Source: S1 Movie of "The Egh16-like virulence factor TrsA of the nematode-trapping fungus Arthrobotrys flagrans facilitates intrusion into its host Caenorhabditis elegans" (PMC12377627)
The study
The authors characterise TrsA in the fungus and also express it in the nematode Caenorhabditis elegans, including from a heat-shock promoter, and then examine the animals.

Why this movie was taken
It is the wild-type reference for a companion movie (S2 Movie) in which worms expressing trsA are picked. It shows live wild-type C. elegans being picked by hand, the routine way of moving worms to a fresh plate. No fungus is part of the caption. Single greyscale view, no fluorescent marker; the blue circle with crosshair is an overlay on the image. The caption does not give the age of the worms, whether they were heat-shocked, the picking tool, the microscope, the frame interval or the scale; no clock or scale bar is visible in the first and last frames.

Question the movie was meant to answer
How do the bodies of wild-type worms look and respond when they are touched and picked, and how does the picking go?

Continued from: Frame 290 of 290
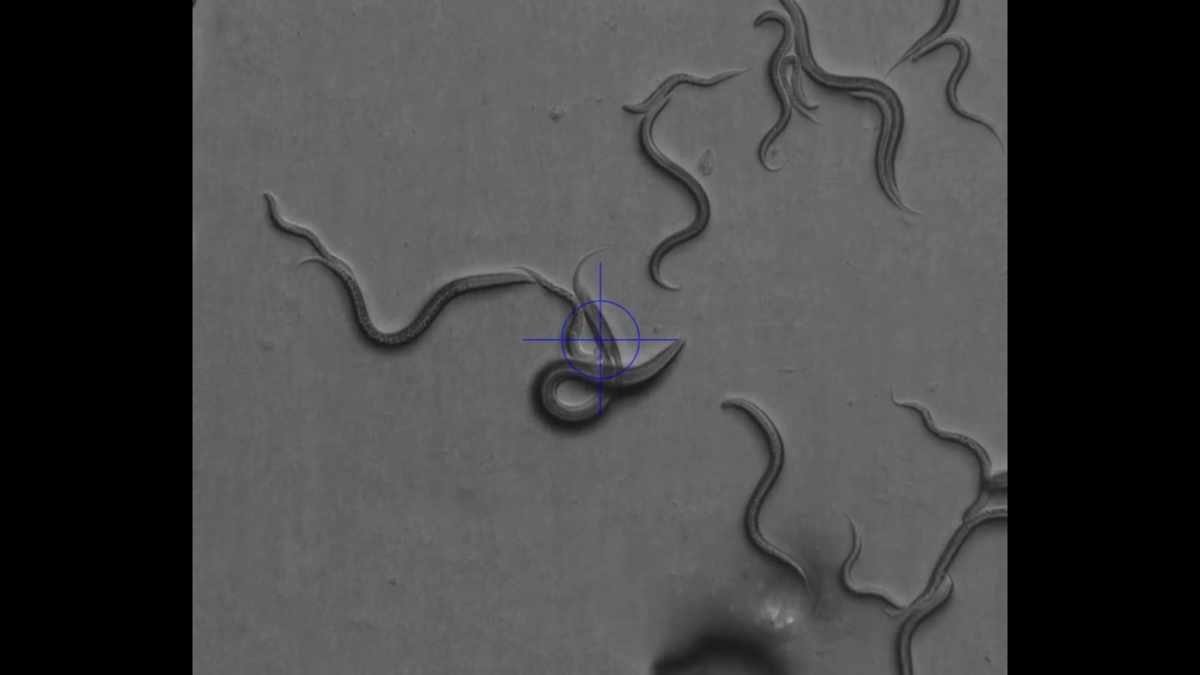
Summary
Each worm is a pressurised tube. Flexible cuticle holds the internal pressure, body-wall muscle bends the body against it, and a water film grips the worm to the agar. Picking is a contest between that film and the tool, with the cuticle carrying the load. No clock is shown, so times are frame numbers.

From 1 to 33, the tool bent worms, set down at least one slender worm that hung from it, and lifted away empty. By 67 a large worm ran straight and taut toward the tool. By 73 it had gone from the agar, which was left gouged. The tool was out of view from about 81 to 91. One slender worm crawled off the gouge's rim, while another kept moving inside (159–190). At about 159–161 the tool pressed on bare agar, leaving a fading print. By 177 a worm was seen attached to it; the agar's film peeled it off, and by 190 it was free. It backed away tail-first until about 264. By 290 it had made a deep turn and pushed its head onto open agar. Meanwhile (195–201) the tool dragged a small worm just over half its body length and left it; it soon bent and crawled again.

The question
The movie largely answers the question. Wild-type bodies look smooth and even. They bend or straighten under the tool without visible kink, constriction or leak (1, 67, 185), and the picked worm coils tightly afterwards (290). Both the picked and the dragged worm moved on by themselves, so handling did not visibly harm them. Other worms kept crawling, and touch responses cannot be separated from spontaneous movement.

The lift itself is inferred: the worm vanished behind the tool (72–73) and was seen attached only later. The released worm is very probably the same one, since length agrees within about 2% and both carry a pale spot about a quarter of the body from the head, but litter-mates of one age would share these. Only one pick and release can be followed, without scale, age or heat-shock status, and fine cuticle damage could be missed. In S2 the trsA-expressing worm is only about three times as long as wide (the large worm here is nearly twenty times), shows no obvious crawling, and ends in displaced, folded or torn parts after repeated handling. Those are single animals, so the contrast is an illustration rather than a measurement of trsA's effect.

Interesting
1. The released worm backed up, then made an omega-like turn (195–290), the usual order of an escape from head touch, in which longer reversals more often end in such turns (PMC3614513). Its head was the last part to leave the tool. I am fairly sure of the sequence and unsure of its cause; a small worm also touched its flank as the turn deepened. Scoring reversals and turns in picked, unpicked and touch-insensitive *mec-4* worms would test it.

2. The worm left the tool after the tool had pressed the agar and its tail met the surface, apparently peeled off by the water film (159–190). Adhesion may thus decide both capture and release, and a changed cuticle surface could shift the balance. I am fairly confident of the peeling, less so of the mechanism. Measuring detachment force on drier and wetter agar, and in surface-coat mutants such as *bus-17*, would test it.

3. Worms lie along or inside the gouge (130–190) and closely side by side (290). Capillary attraction could hold them, or they could be following edges by touch. I am unsure which. Comparing live, paralysed and *mec-3* worms at moulded agar edges, with varied moisture, would help; *mec-3* worms respond less to edges, whereas *mec-10* worms behave like wild type (PMC8356024).

